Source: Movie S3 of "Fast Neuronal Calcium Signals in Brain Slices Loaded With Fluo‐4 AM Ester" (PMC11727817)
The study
The authors load mouse hippocampal slices (350 µm thick, C57Bl6 mice aged 30 to 40 days) with the calcium dye Fluo-4 AM, stimulate the mossy fibre pathway electrically and test what fast imaging of the dye can report.

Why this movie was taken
It is the example with 50 µM 4-aminopyridine, a blocker of voltage-gated potassium channels used to mimic epileptic conditions. Six current pulses are given at 100 Hz through a pipette at the end of the mossy fibre pathway. Grey is a transmitted infrared light image; the overlaid colour is the smoothed fractional change in Fluo-4 fluorescence, a report of calcium change. Values below a cut-off (1% in the matching figure) are left uncoloured, and dark pixels are masked. Single panel, no colour bar, clock or scale bar. Recorded at 2000 frames/s; each movie frame averages four, so about 2 ms per frame.

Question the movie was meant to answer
With this drug present, where and when does the calcium signal change around the stimulation, and how does it evolve over time?

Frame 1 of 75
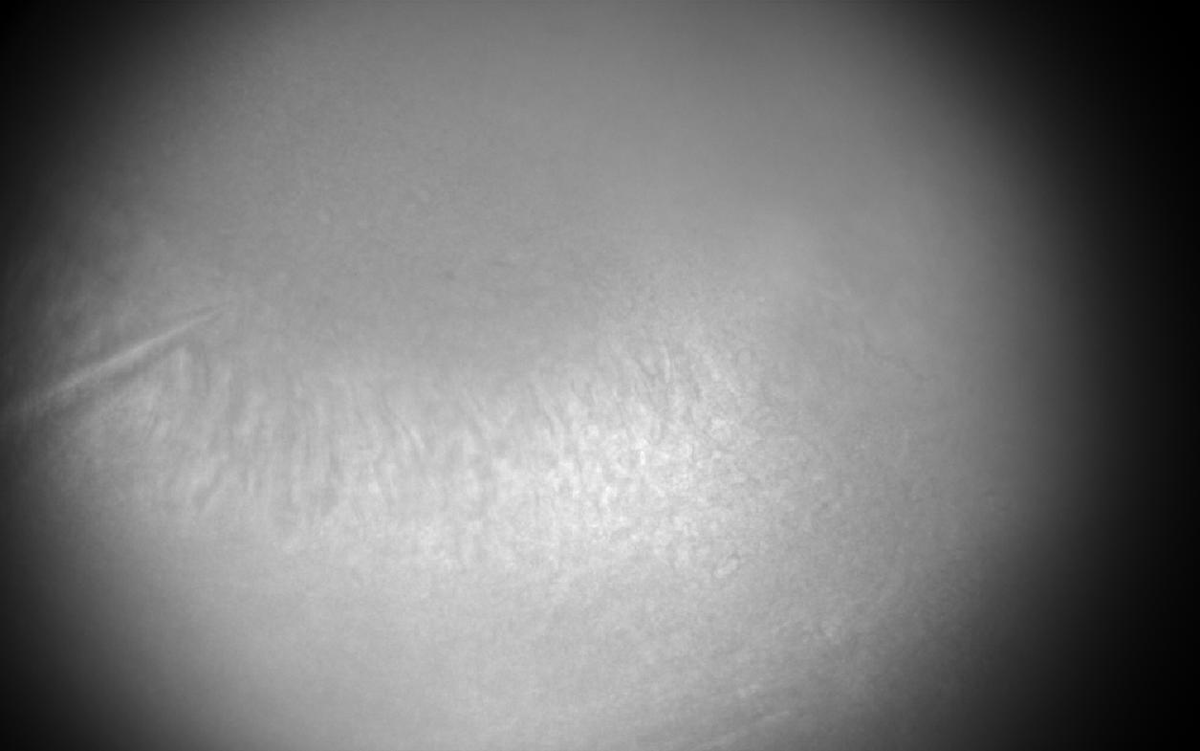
This slice holds what is probably hippocampal area CA3, at rest. The curved, striated band is its pyramidal cell layer, with cell bodies packed together and thick proximal dendrites seen in the transmitted infrared image. The smoother tissue on its concave side is probably stratum lucidum and then radiatum, with stratum oriens on the convex side. Mossy fibres, the unmyelinated axons of dentate granule cells, run through lucidum and make large glutamatergic boutons on the pyramidal cells' proximal dendrites. Pyramidal cells also excite one another through recurrent collaterals, while interneurons hold that loop in check. The far end of the band is harder to assign: with the pipette at the same site, related slice work imaged the last part of CA3 together with much of CA1 (PMC13167447).

The stimulating pipette ends beside the dendritic edge of the band. Six pulses at 100 Hz should fire mossy fibres there, sending spikes backward along the axons as well as releasing transmitter locally, and may also excite other nearby axons and dendrites directly. 4-Aminopyridine blocks potassium channels that normally end each spike, so terminals should admit more calcium and release more glutamate. The test is whether the calcium rise stays local or spreads through the network.

For now no tissue is coloured, even at the pipette tip, so no fluorescence change exceeds the cut-off. The drug alone is not driving a detectable discharge at this instant, though smaller activity could be hidden.

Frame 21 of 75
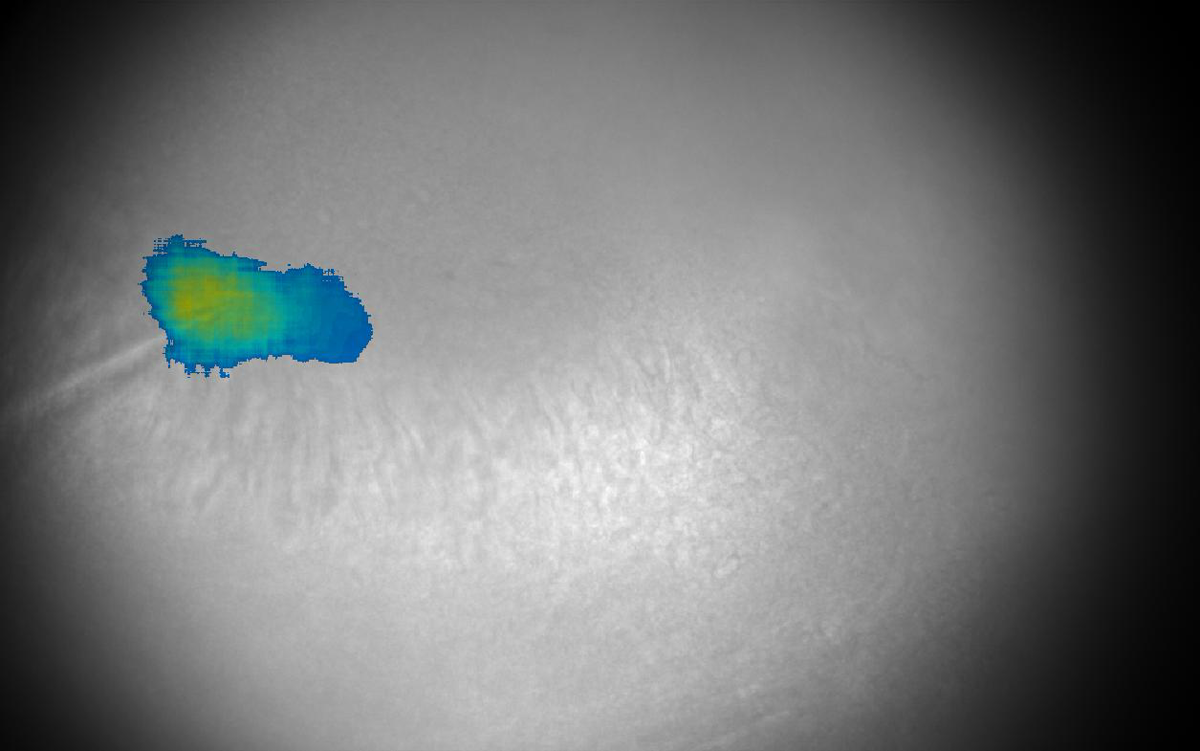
Axons and synapses around the pipette tip take in calcium in two steps, so stimulation has evidently begun. Fluo-4 fluorescence first crosses the cut-off at about 32 ms, in a small patch confined to the tip, and holds nearly steady there for about 6 ms. By 40 ms it jumps by nearly half at the tip, and a tongue extends along the dendritic edge of the pyramidal layer, the expected course of stratum lucidum. Two steps about 8 to 10 ms apart fit the first two pulses of a 100 Hz train, with calcium from the second adding to what remains from the first.

The tongue's shape suggests that spikes are running along mossy fibres and opening voltage-gated calcium channels in their boutons. Calcium diffusion is far too slow to cover this distance in one 2 ms step. Pyramidal dendrites crossing the same strip may contribute through glutamate receptors and their own calcium channels; the bulk-loaded dye cannot separate them from boutons.

The cell-body band and stratum oriens remain below the cut-off, so there is no sign yet of widespread pyramidal firing, though weak or poorly loaded responses could be missed. Scatter and smoothing probably widen the edges. So far, the response is local and pathway-shaped, even with 4-aminopyridine.

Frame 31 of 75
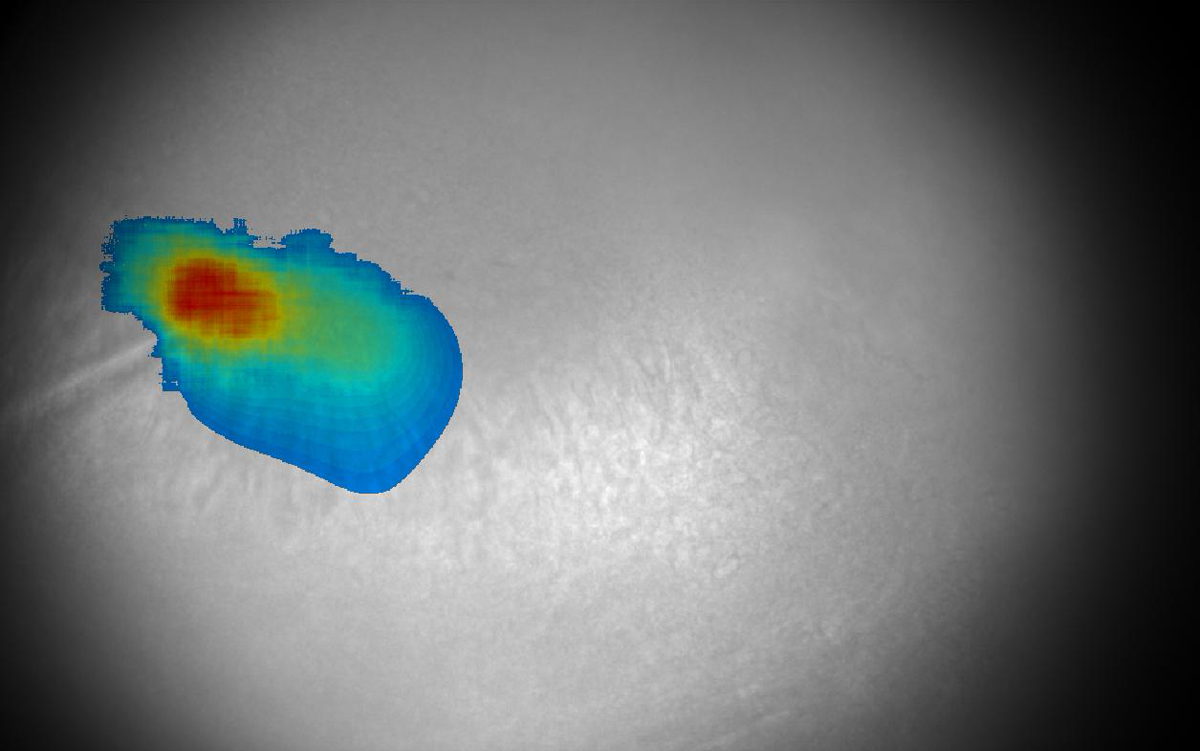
Pyramidal cells now appear to be joining the response, probably because mossy fibre input has driven some of them to fire. For the first several milliseconds the Fluo-4 signal mainly lengthens along the dendritic edge. It then turns across the striated band within about 6 ms, bulging first at the end away from the pipette and then filling in nearer to it, with a brief retreat before the last step. Spikes invading somata and proximal dendrites would open calcium channels there, and recurrent excitation may be recruiting neighbours. Direct stimulation is a weaker explanation, since the signal crosses the band late and away from the tip, but heavy smoothing and gradual threshold crossing could exaggerate the advance.

Calcium near the tip climbs in two further steps, beginning near 50 and 60 ms. With the rises near 32 and 40 ms that makes four, almost evenly spaced, so they very probably mark the first four pulses of the 100 Hz train, each adding calcium before the terminals have cleared the last. Most of the band remains below the cut-off, so this is still regional recruitment.

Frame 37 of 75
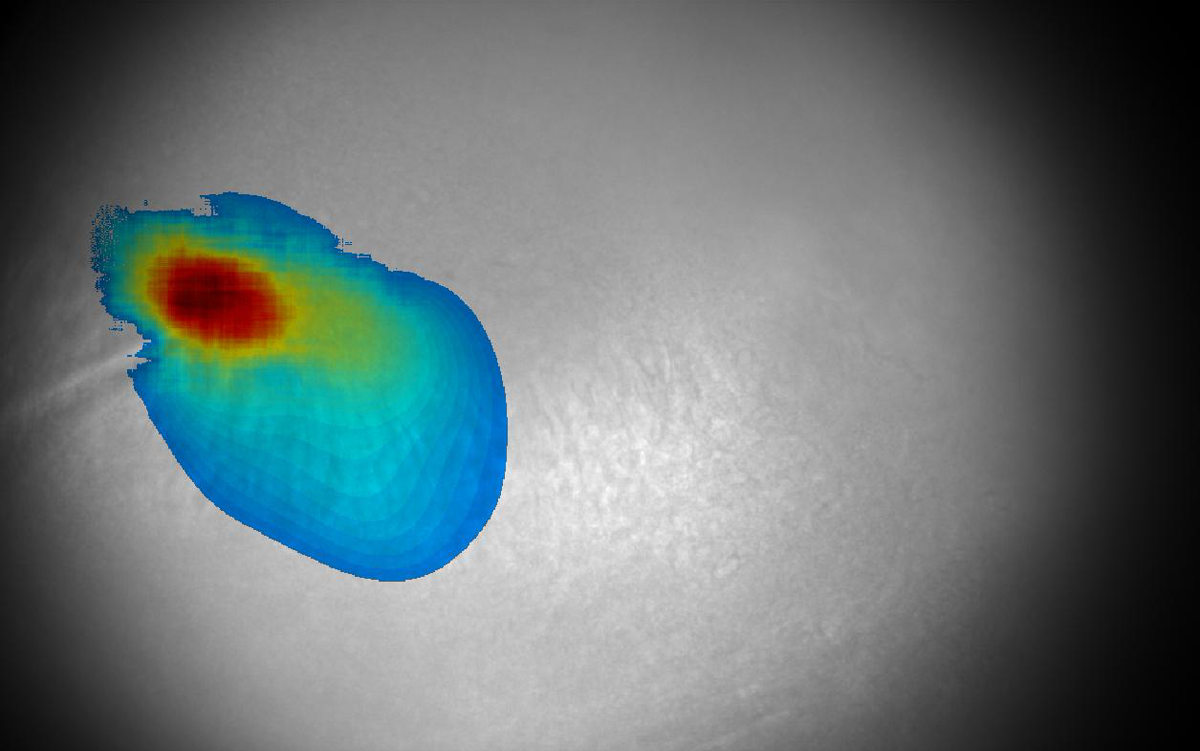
Pyramidal cells are being recruited more strongly, and their response no longer simply follows calcium at the pipette tip. Fluo-4 fluorescence there surges, sags slightly for about 6 ms, then surges again, about 10 ms between rises. That strengthens the case for 100 Hz pulses adding calcium to partly recovering boutons, although the brief sag may include noise.

During the sag, the signal still advances across the cell-body band, before pausing briefly and then filling in toward the pipette. Light scattered from the tip would not grow while its source dims, so delayed synaptic firing of pyramidal cells, perhaps reinforced by recurrent collaterals, fits better. The signal now reaches the band's convex margin and perhaps stratum oriens, where basal dendrites and recurrent axons lie.

Spread along the band is more modest, and most of it stays below the cut-off, so 4-aminopyridine has not yet produced an all-or-none network discharge. A small late extension toward radiatum is too brief to interpret.

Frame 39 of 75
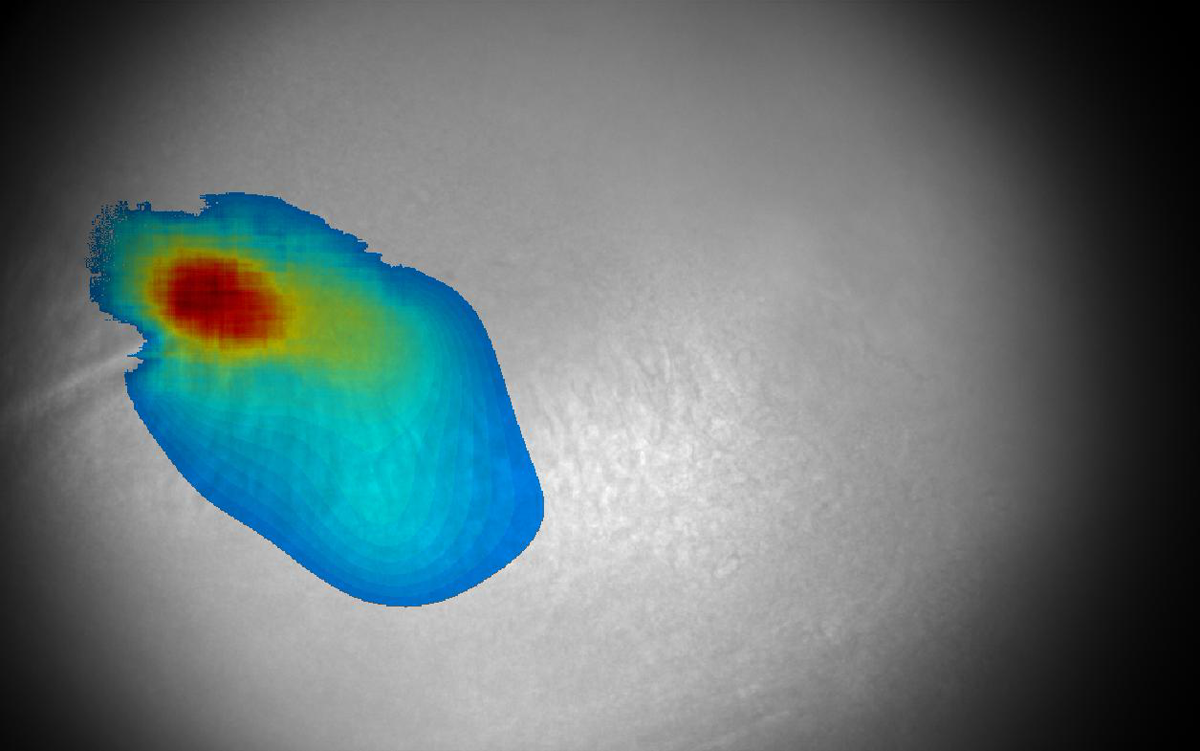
Pyramidal cells are becoming a focus of the response in their own right, though not yet one separate from the fibres at the pipette. Over about 4 ms, Fluo-4 fluorescence eases slightly at the tip, as expected between pulses, while it strengthens within the cell-body band. There it forms a ridge, a second centre still joined to the tip by a continuous slope. The opposite changes at tip and band support local calcium entry during pyramidal cell firing, since light scattered from a fading source should fade with it. The slope itself cannot decide this, because smoothing would blend two nearby sources.

The responding region also gains a lobe along the band, away from the pipette. Most of that advance comes in the first 2 ms, after which the lobe broadens more than it lengthens. Recurrent collaterals exciting neighbouring pyramidal cells could explain this direction, with 4-aminopyridine boosting glutamate release at their synapses. Mossy fibre input arriving in parallel remains possible, and cells already rising slowly may simply have crossed the cut-off together. The more distant band still shows no detectable response.

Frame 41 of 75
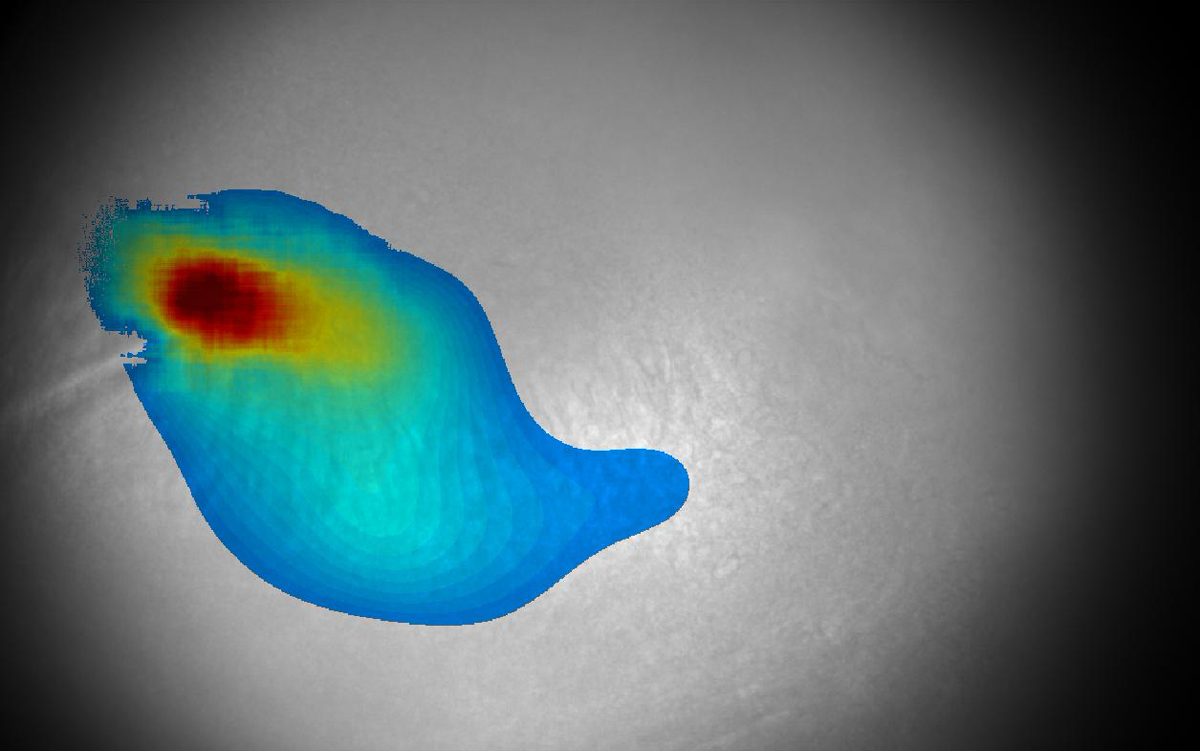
Pyramidal cells farther along the band are now being drawn in, so the response has begun to travel through the cell-body layer. Over about 4 ms, the lobe seen earlier draws out into a narrow tongue within the band, about three quarters of it in the last 2 ms. The adjoining dendritic strip stays below the cut-off, which favours recurrent collaterals passing excitation between pyramidal cells over mossy fibre input arriving in parallel, although weak bouton signals could be missed. The tongue is barely above the cut-off, so a small, nearly simultaneous rise could look like a fast front.

Calcium at the pipette changes little at first, then surges in the last 2 ms, roughly 10 ms after the last rise. This is the sixth evenly spaced step since the first at about 32 ms, so all six pulses have probably now been delivered. The lobe had begun to lengthen before this surge, but most of its advance coincides with it. Earlier pulses may therefore have started the recruitment, while this one may have driven part of it. The second centre also strengthens, and the signal widens toward stratum oriens.

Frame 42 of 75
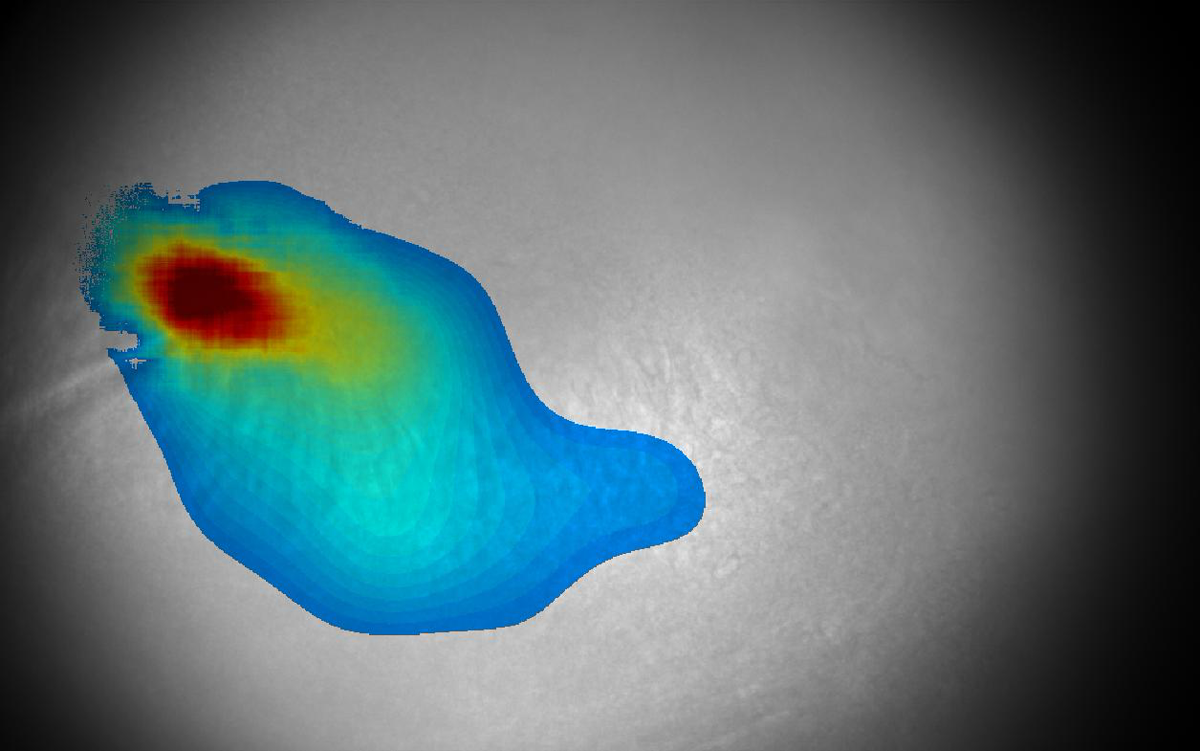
Pyramidal cells just recruited along the band are consolidating their response rather than passing it much farther. In this 2 ms step the narrow tongue lengthens only slightly but thickens, mainly on its dendritic side. Calcium may be entering proximal dendrites as these cells depolarise and fire, or mossy fibre boutons there may now be crossing the cut-off. That second possibility weakens my earlier preference for recurrent collaterals, which relied on the dendritic strip staying undetected.

At the pipette, the strongest Fluo-4 signal broadens further, continuing the surge that began in the previous frame. Its core has reached the top of the display range, so its area can be followed but its true peak cannot. Calcium entry during 4-aminopyridine-prolonged spikes, together with the dye's own binding time, could spread one pulse's response over several milliseconds. The second centre holds its place and broadens slightly, and the edge facing stratum oriens shifts only a little. The far band remains undetected, so recruitment is still graded and regional.

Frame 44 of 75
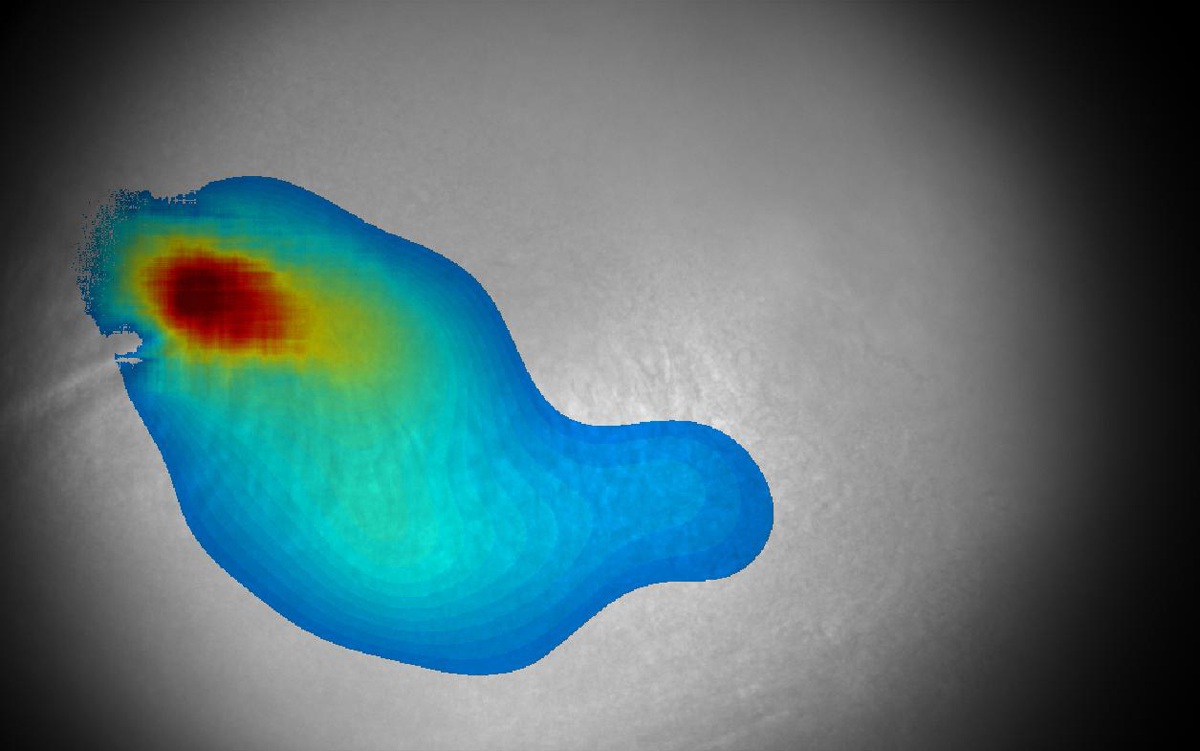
Recruitment of pyramidal cells along the band resumes and accelerates, so the slowing in my last note was only a brief pause. Over 4 ms the tongue lengthens steadily, more in the second 2 ms than in the first, and its far end swells into a rounded lobe with a faint plateau of its own. Meanwhile Fluo-4 fluorescence at the pipette eases while the second centre strengthens. Calcium rising in the cells as it falls at the stimulated fibres fits firing a few milliseconds after the last surge, probably by synaptic delay and recurrent excitation enhanced by 4-aminopyridine, and argues against scattered light.

The signal also widens steadily into what is probably stratum oriens, where basal dendrites and recurrent collaterals lie, while the tongue's dendritic margin barely moves. That restores some weight to recurrent spread over mossy fibre input, although cells rising together could still mimic a front. The far band remains undetected.

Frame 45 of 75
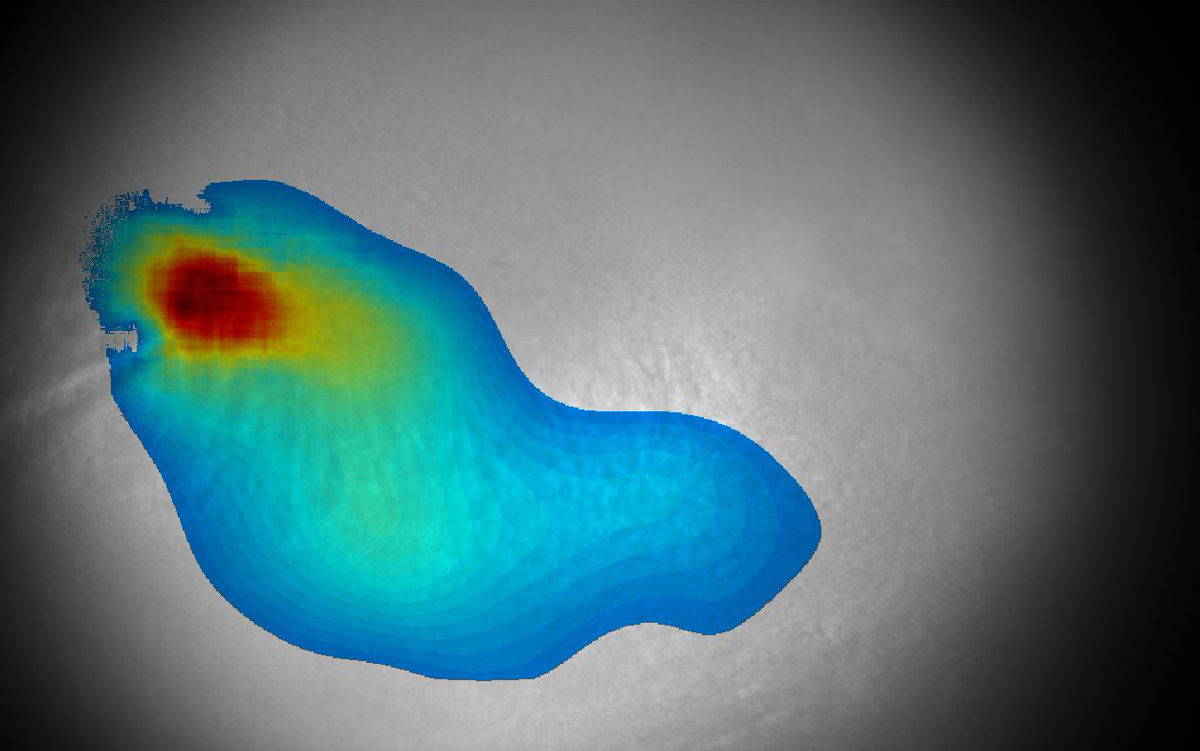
Pyramidal cells along the band are now responding more strongly as well as in greater number. In this 2 ms step Fluo-4 fluorescence rises throughout the recently recruited lobe, including its interior plateau, while the far end advances again. Calcium is therefore building in cells already above the cut-off, probably as more of them fire, so the lobe is not just a faint fringe crossing the threshold.

The lobe widens mostly toward what is probably stratum oriens and only slightly toward the dendritic strip. Recurrent collaterals and basal dendrites lie on that convex side, so this again favours recurrent excitation, although back-propagating spikes filling basal dendrites would look similar.

At the pipette, calcium keeps easing, and the margin toward radiatum draws back slightly, while the second centre strengthens. The stimulated fibres and the pyramidal population thus still move in opposite directions, as expected if the cells follow the last pulse with a delay. The most distant band remains undetected.

